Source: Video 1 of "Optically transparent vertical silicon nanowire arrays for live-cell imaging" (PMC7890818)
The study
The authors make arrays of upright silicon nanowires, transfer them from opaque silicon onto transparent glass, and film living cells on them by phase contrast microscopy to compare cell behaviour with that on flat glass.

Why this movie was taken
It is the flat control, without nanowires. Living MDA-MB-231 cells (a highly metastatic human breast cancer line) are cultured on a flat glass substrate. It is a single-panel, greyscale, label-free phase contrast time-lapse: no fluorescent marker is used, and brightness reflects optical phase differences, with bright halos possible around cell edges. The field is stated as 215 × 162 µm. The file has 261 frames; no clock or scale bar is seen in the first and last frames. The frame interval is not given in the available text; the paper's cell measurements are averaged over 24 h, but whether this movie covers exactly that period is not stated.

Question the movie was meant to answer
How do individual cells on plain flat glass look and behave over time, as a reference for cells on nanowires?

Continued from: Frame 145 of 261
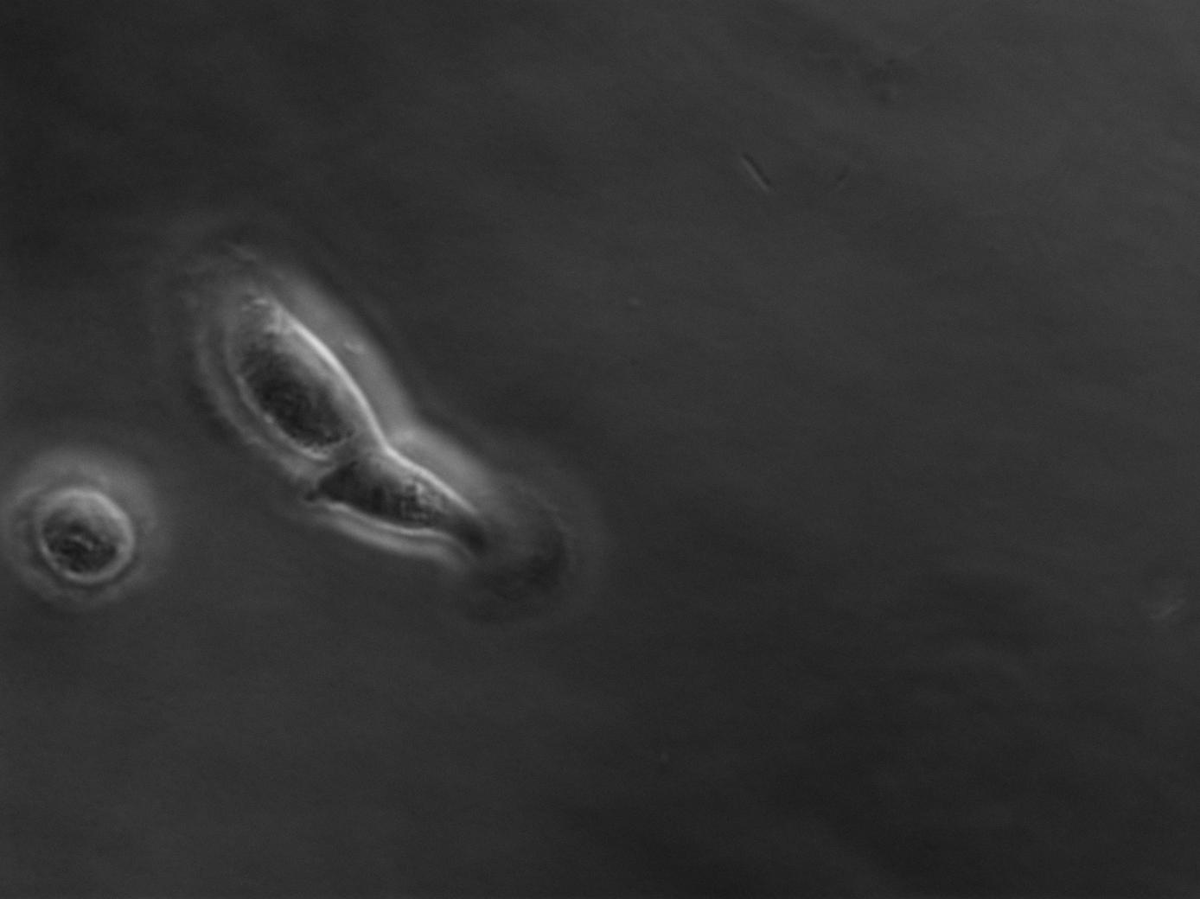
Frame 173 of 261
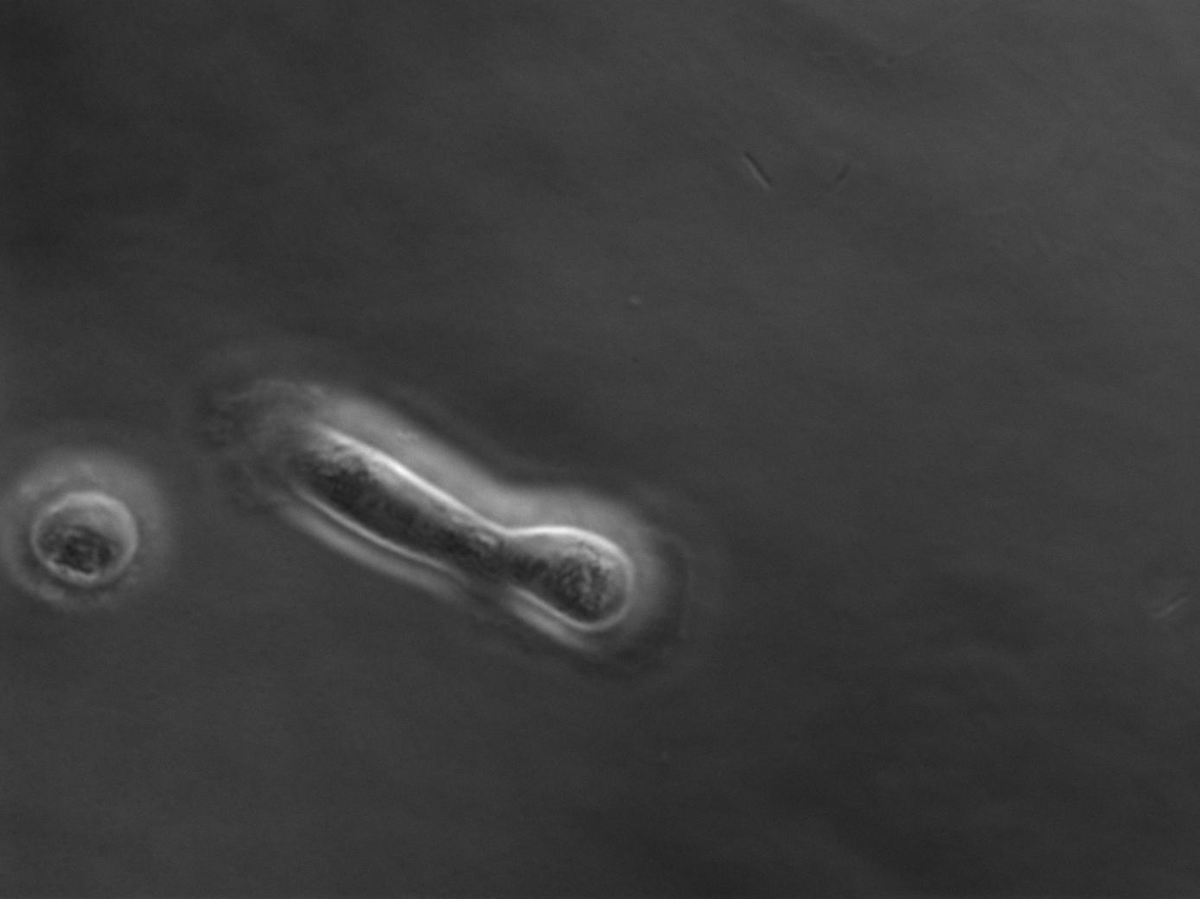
The two cells are now travelling as a linked pair, with the smaller one leading and drawing its tapered rear behind it. Its ruffled front advanced roughly 20 µm while its body rounded up and moved about 35 µm, catching up with the lamella, so the polarity set by its reversal has held.

The larger cell is stretched by opposing pulls. Its outer end stayed ruffled and anchored while its inner end followed the partner, lengthening it from about 42 to 70 µm. The outer end then lost its ruffles and snapped in by roughly 24 µm within about four frames, probably as myosin II tension broke its adhesions, but soon extended a new lamella on the same side.

The narrow junction shifted about 30 µm without parting, so cell–cell attachment regains plausibility, though active following or overlap would look similar. Outward protrusion still fits contact inhibition, but it does not produce separation. The leftmost cell remains round. Its dark interior sits to one side, but the other rounded cells share this bias, so it is probably at least partly optical and does not by itself show polarity.

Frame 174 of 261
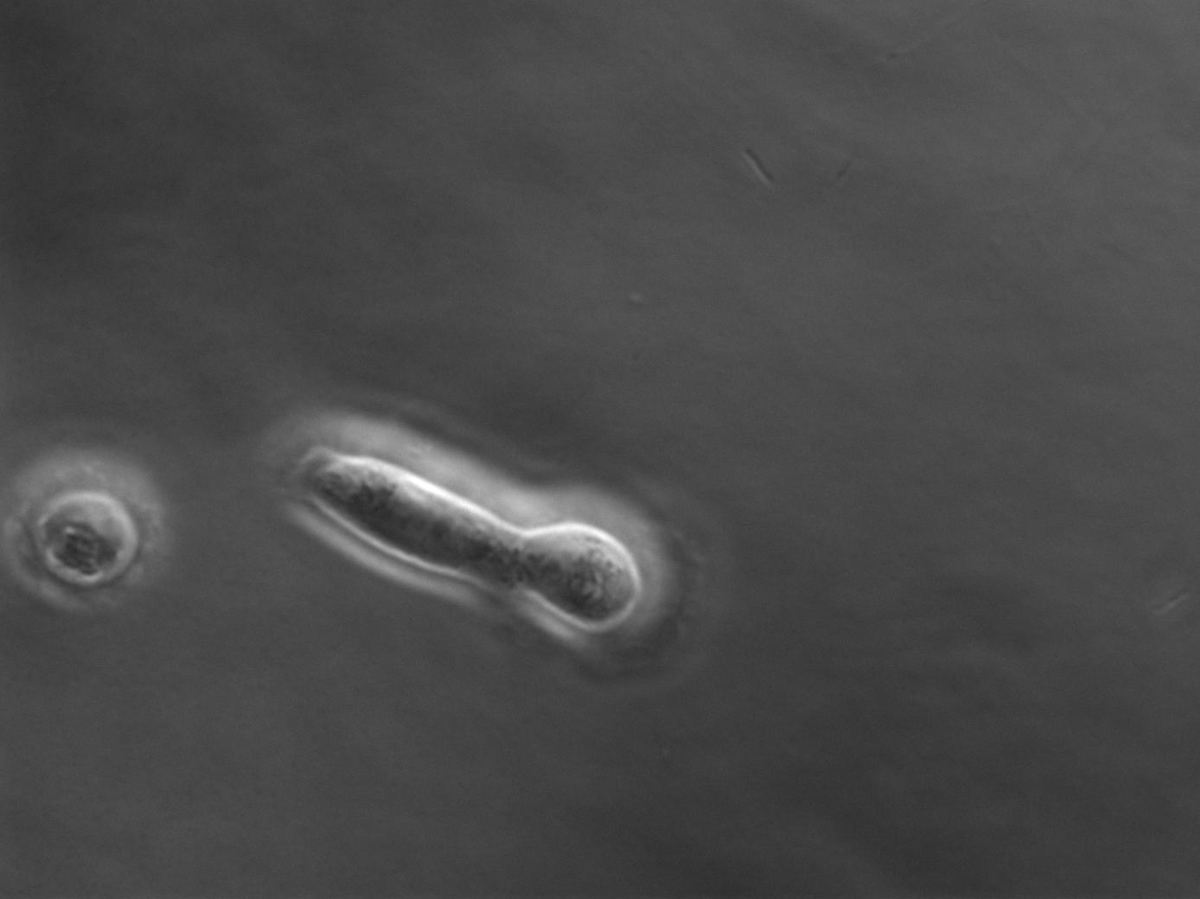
The larger, trailing cell has just lost the lamella it had re-extended at its outer end, leaving the linked pair with visible protrusion mainly at the smaller cell's front. Within one frame the ruffled sheet withdrew by roughly 15–20 µm, leaving a blunt, sharply outlined end, while the thicker granular body behind it moved only about 5 µm toward its partner. The thin sheet therefore collapsed more than the body travelled. Its young adhesions probably failed under myosin II tension, although a local drop in actin assembly could have let it fold back too.

The junction shifted about 3 µm toward the leading cell and stayed intact, and the leader's body rounded slightly against it, consistent with slack released from behind. With the opposing pull weakened, the pair could now move more freely, but this frame alone does not show that. The leftmost cell remains round.

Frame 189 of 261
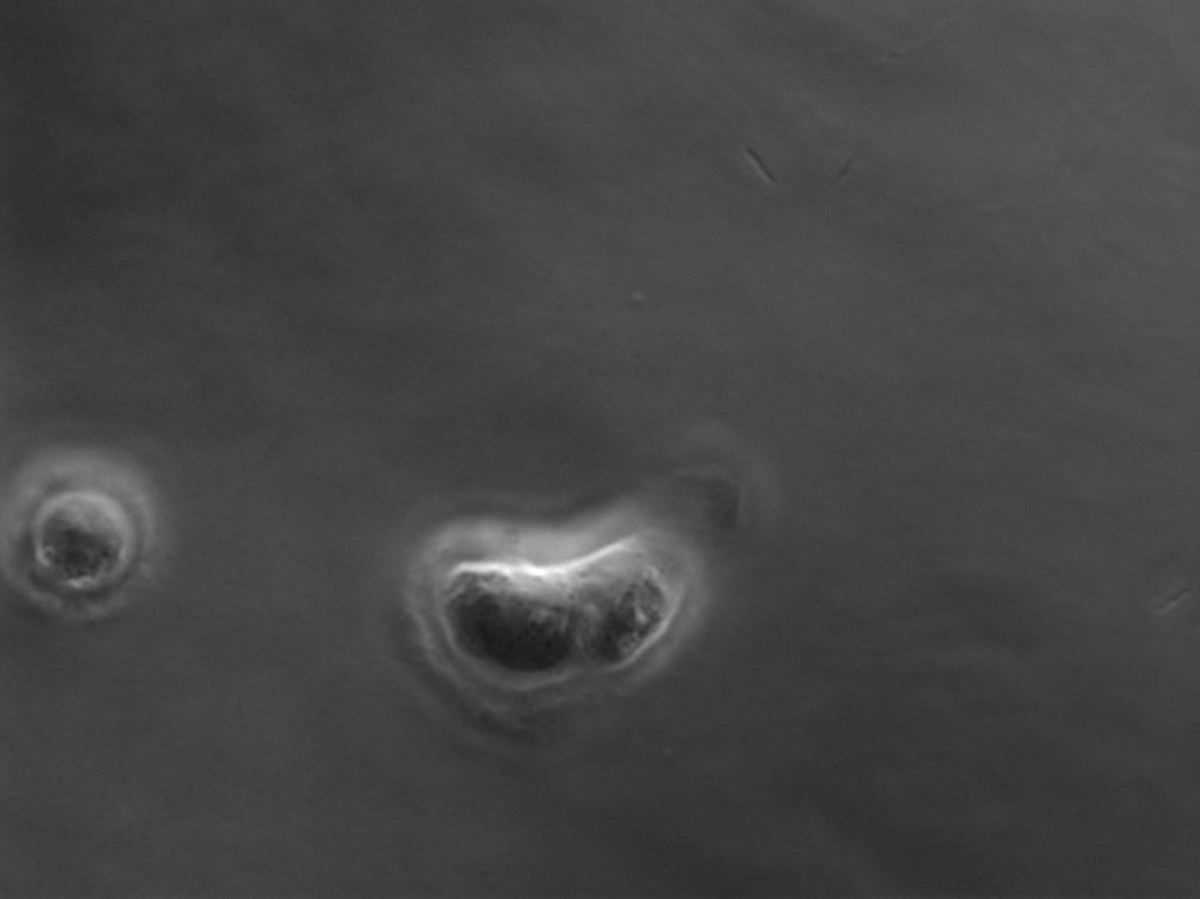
The pair has collapsed into a compact doublet and is now repolarising, with its two fronts pointing away from each other. The larger cell's outer end came in by another 25 µm or so within about three frames, and the cell rounded to about 22 µm. This probably reflects myosin II contraction after most of its adhesions there had failed. The smaller cell's body moved about 10 µm, mostly early, then nearly stopped, so losing the rear anchor did not free the pair to travel as I suggested.

The larger cell then ruffled around much of its free margin before its protrusion became concentrated on the side away from its partner, while the smaller cell swung its lamella toward its opposite flank. Both bodies flattened into a bean shape. Their smooth concave edge runs across the junction, possibly held under shared actomyosin tension, which would favour attachment, although close apposition could look the same. Protrusion away from contact again fits contact inhibition without separation. The leftmost cell remains round.

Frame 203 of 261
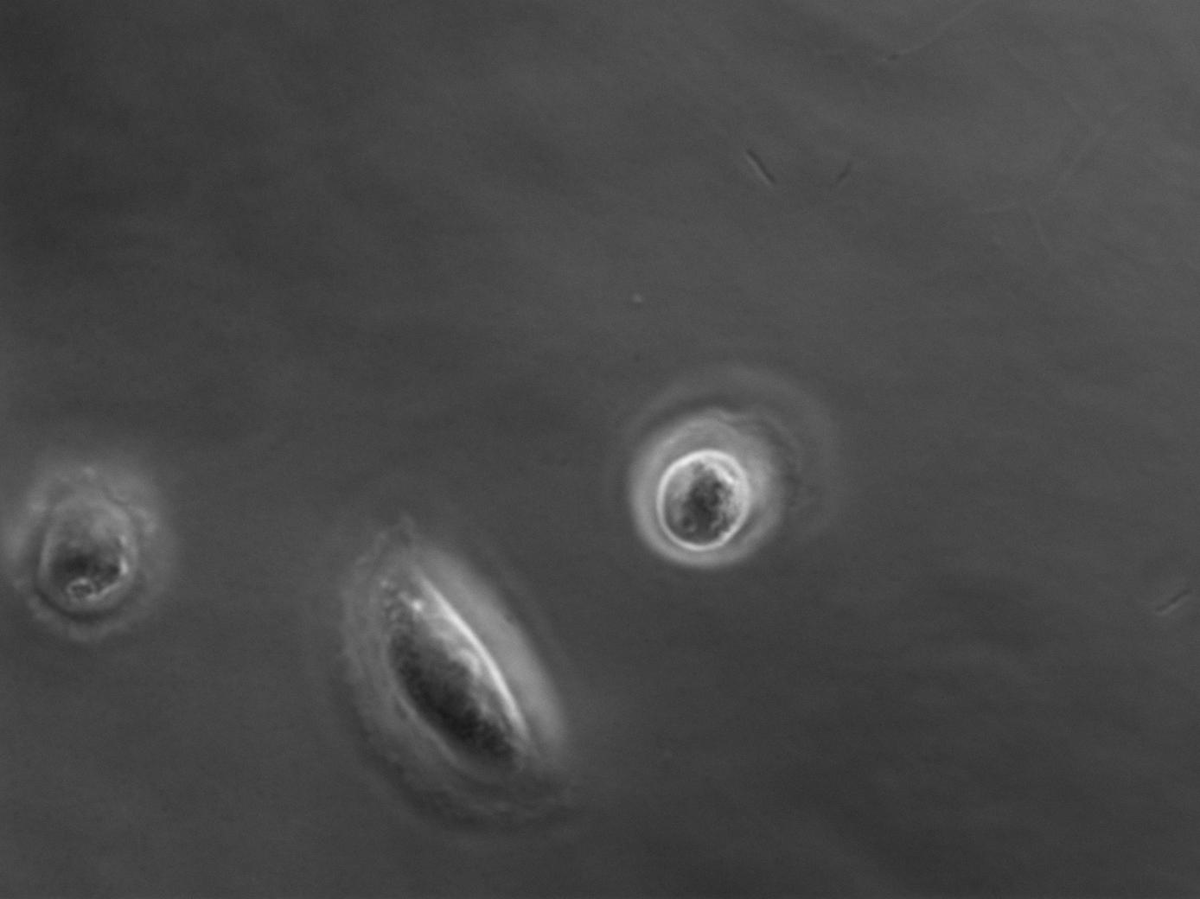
The pair has parted: each cell pulled toward its own outward-facing front until the contact gave way. The smooth shared edge first kinked into a V at the junction as the smaller cell stretched behind its lamella. The larger cell spread a broad crescent of ruffles on its free side. Contact held while tension presumably built, then a gap opened; within the last two frames the smaller cell's body jumped about 15 µm and rounded to roughly 17 µm, while a faint lamella remained ahead of it. This fits rear release by myosin II contraction, unlike its earlier front-release recoil toward the partner.

The centres are now about 54 µm apart, up from 20, with no visible tether, so any cell–cell adhesion was breakable, and a lasting shared actomyosin edge now looks unlikely. Outward protrusion followed by separation strengthens contact inhibition of locomotion. The larger cell's ruffles lie opposite a smooth rear, suggesting front–rear polarity.

The leftmost cell has a wider ruffled fringe and weaker halo, perhaps finally starting to spread.

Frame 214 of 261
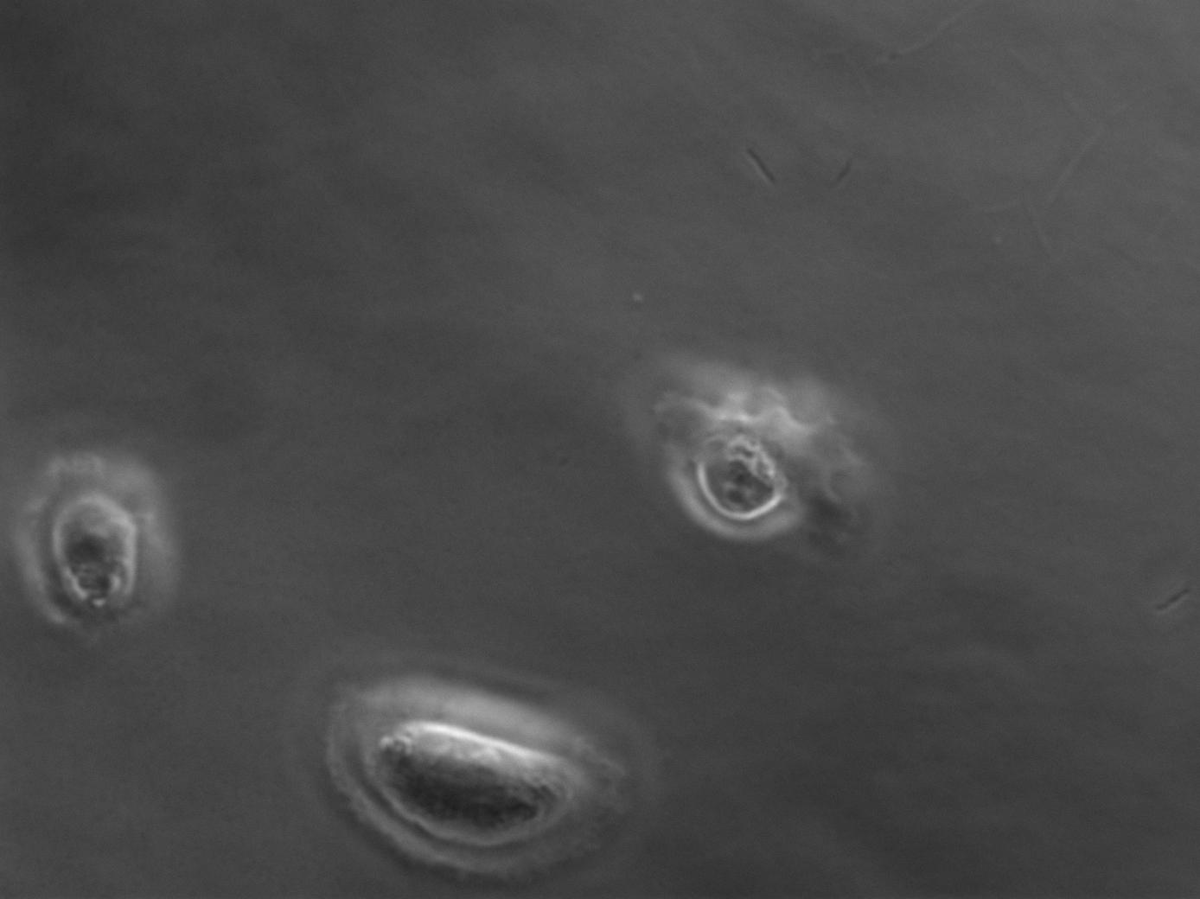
The separated cells keep moving apart under their own front–rear polarity: their centres are now about 74 µm apart, up from 54. The larger cell glides as a crescent, with a broad ruffled lamella ahead and a smooth rear facing its former partner, and its body has moved roughly 19 µm. One flank first lagged, stretching into a thin horn, then pulled in by about 17 µm within two frames, after which the cell swung round. Myosin II probably broke that flank's last adhesions, so uneven release helped steer the turn. Because the smooth rear persists without contact, it is more likely this cell's own contractile arc than a structure held by the junction.

The smaller cell moved only about 8 µm and stays round, but its lamella grew into folded ruffles on the far side. Vigorous actin assembly with weak adhesion could explain this poor traction. Continued separation fits contact inhibition with lasting polarity, though chance persistence would look similar.

The leftmost cell became more oval, but the spreading I suspected has not progressed.

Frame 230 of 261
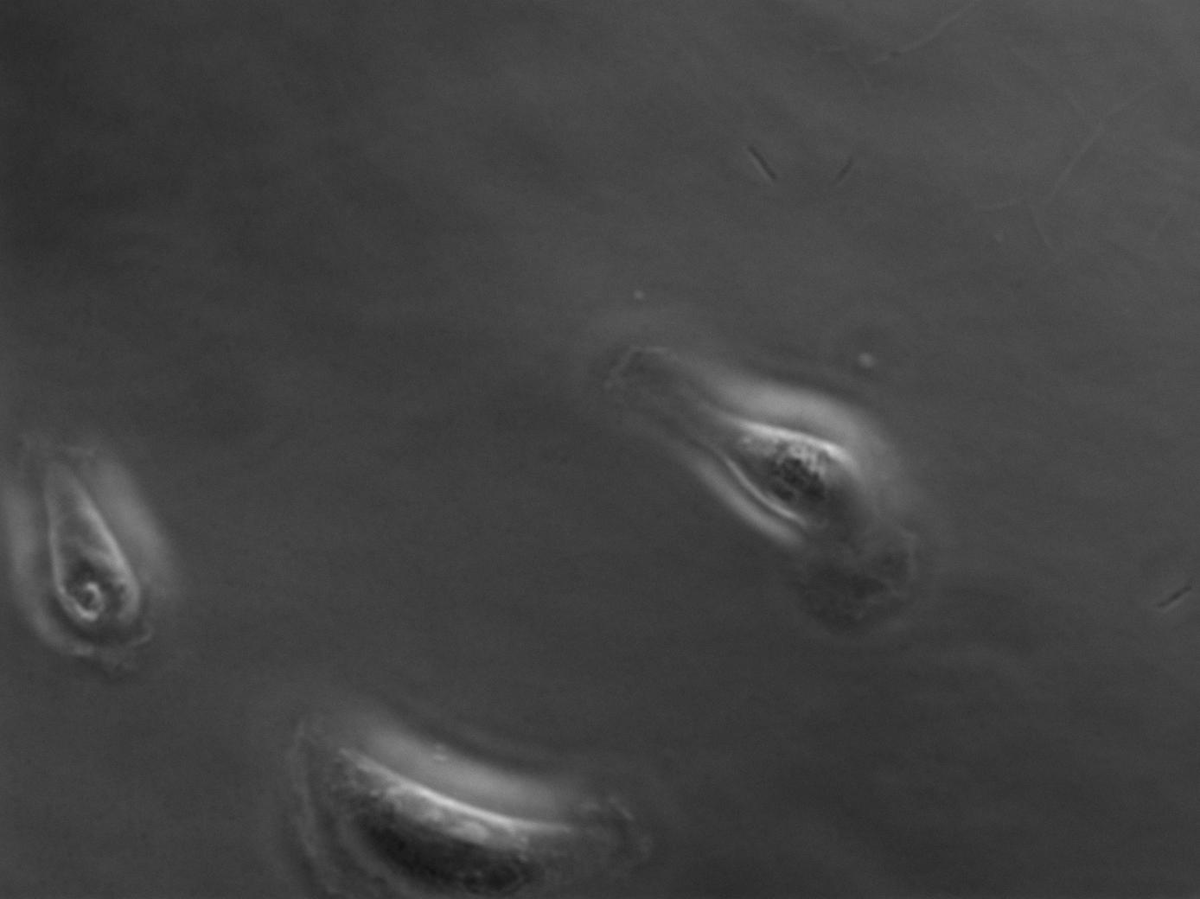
The smaller cell has split its single broad front into two opposing ones, so it stretches instead of advancing. The ruffles midway along its far side fell away within about five frames while the two corners kept protruding. The cell then flattened into a roughly 70 µm spindle whose body moved only about 9 µm. Adhesion has evidently caught up with protrusion, since the lamellae now hold the body under tension. This axis runs across the direction away from its former partner, so contact inhibition no longer explains its steering.

The larger cell keeps its direction, and its rear midpoint advances about 11 µm as it begins to leave the field. Its flanks lag, bending the smooth rear into a concave arc, probably a contractile actomyosin bundle strung between flank adhesions. Its persistence without contact supports a cell-intrinsic structure.

The leftmost cell has finally lengthened, from about 20 to 32 µm, tapering at one pole with its granular contents at the other. The earlier hint of spreading was therefore real, but which pole leads remains unclear.

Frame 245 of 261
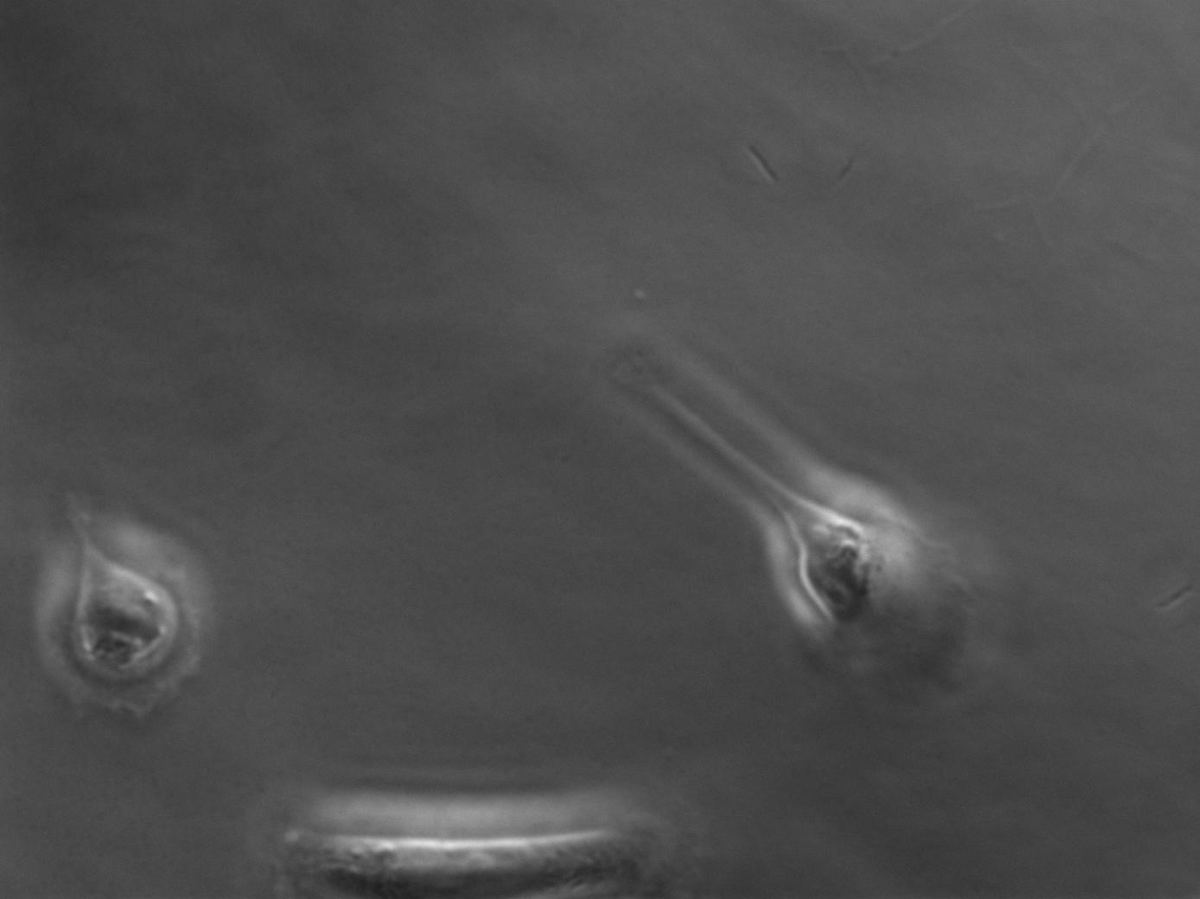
The smaller cell has resolved its tug-of-war: the end nearer the larger cell has won as front, and the opposite end is becoming a trailing tail. The body moved about 21 µm toward the winning lamella, whose edge broadened and advanced, while the other end held its place and thinned into a stalk roughly 35 µm long. Its tip adhesions evidently still resist; myosin II tension is probably building, but rear release has not occurred.

The leftmost cell now shows which pole leads. It stretched further, then its tapered pole pulled in by about 15 µm within two frames, leaving a teardrop with ruffles at the granular pole and a fine tail behind. The body moved roughly 10 µm that way, a first clear crawling step.

The larger cell turned as its lagging flank swung forward about 17 µm, mostly early. Its rear then lay nearly straight and widened, as expected of a contractile edge held taut between flank adhesions; its advance slowed, but its front is out of view.

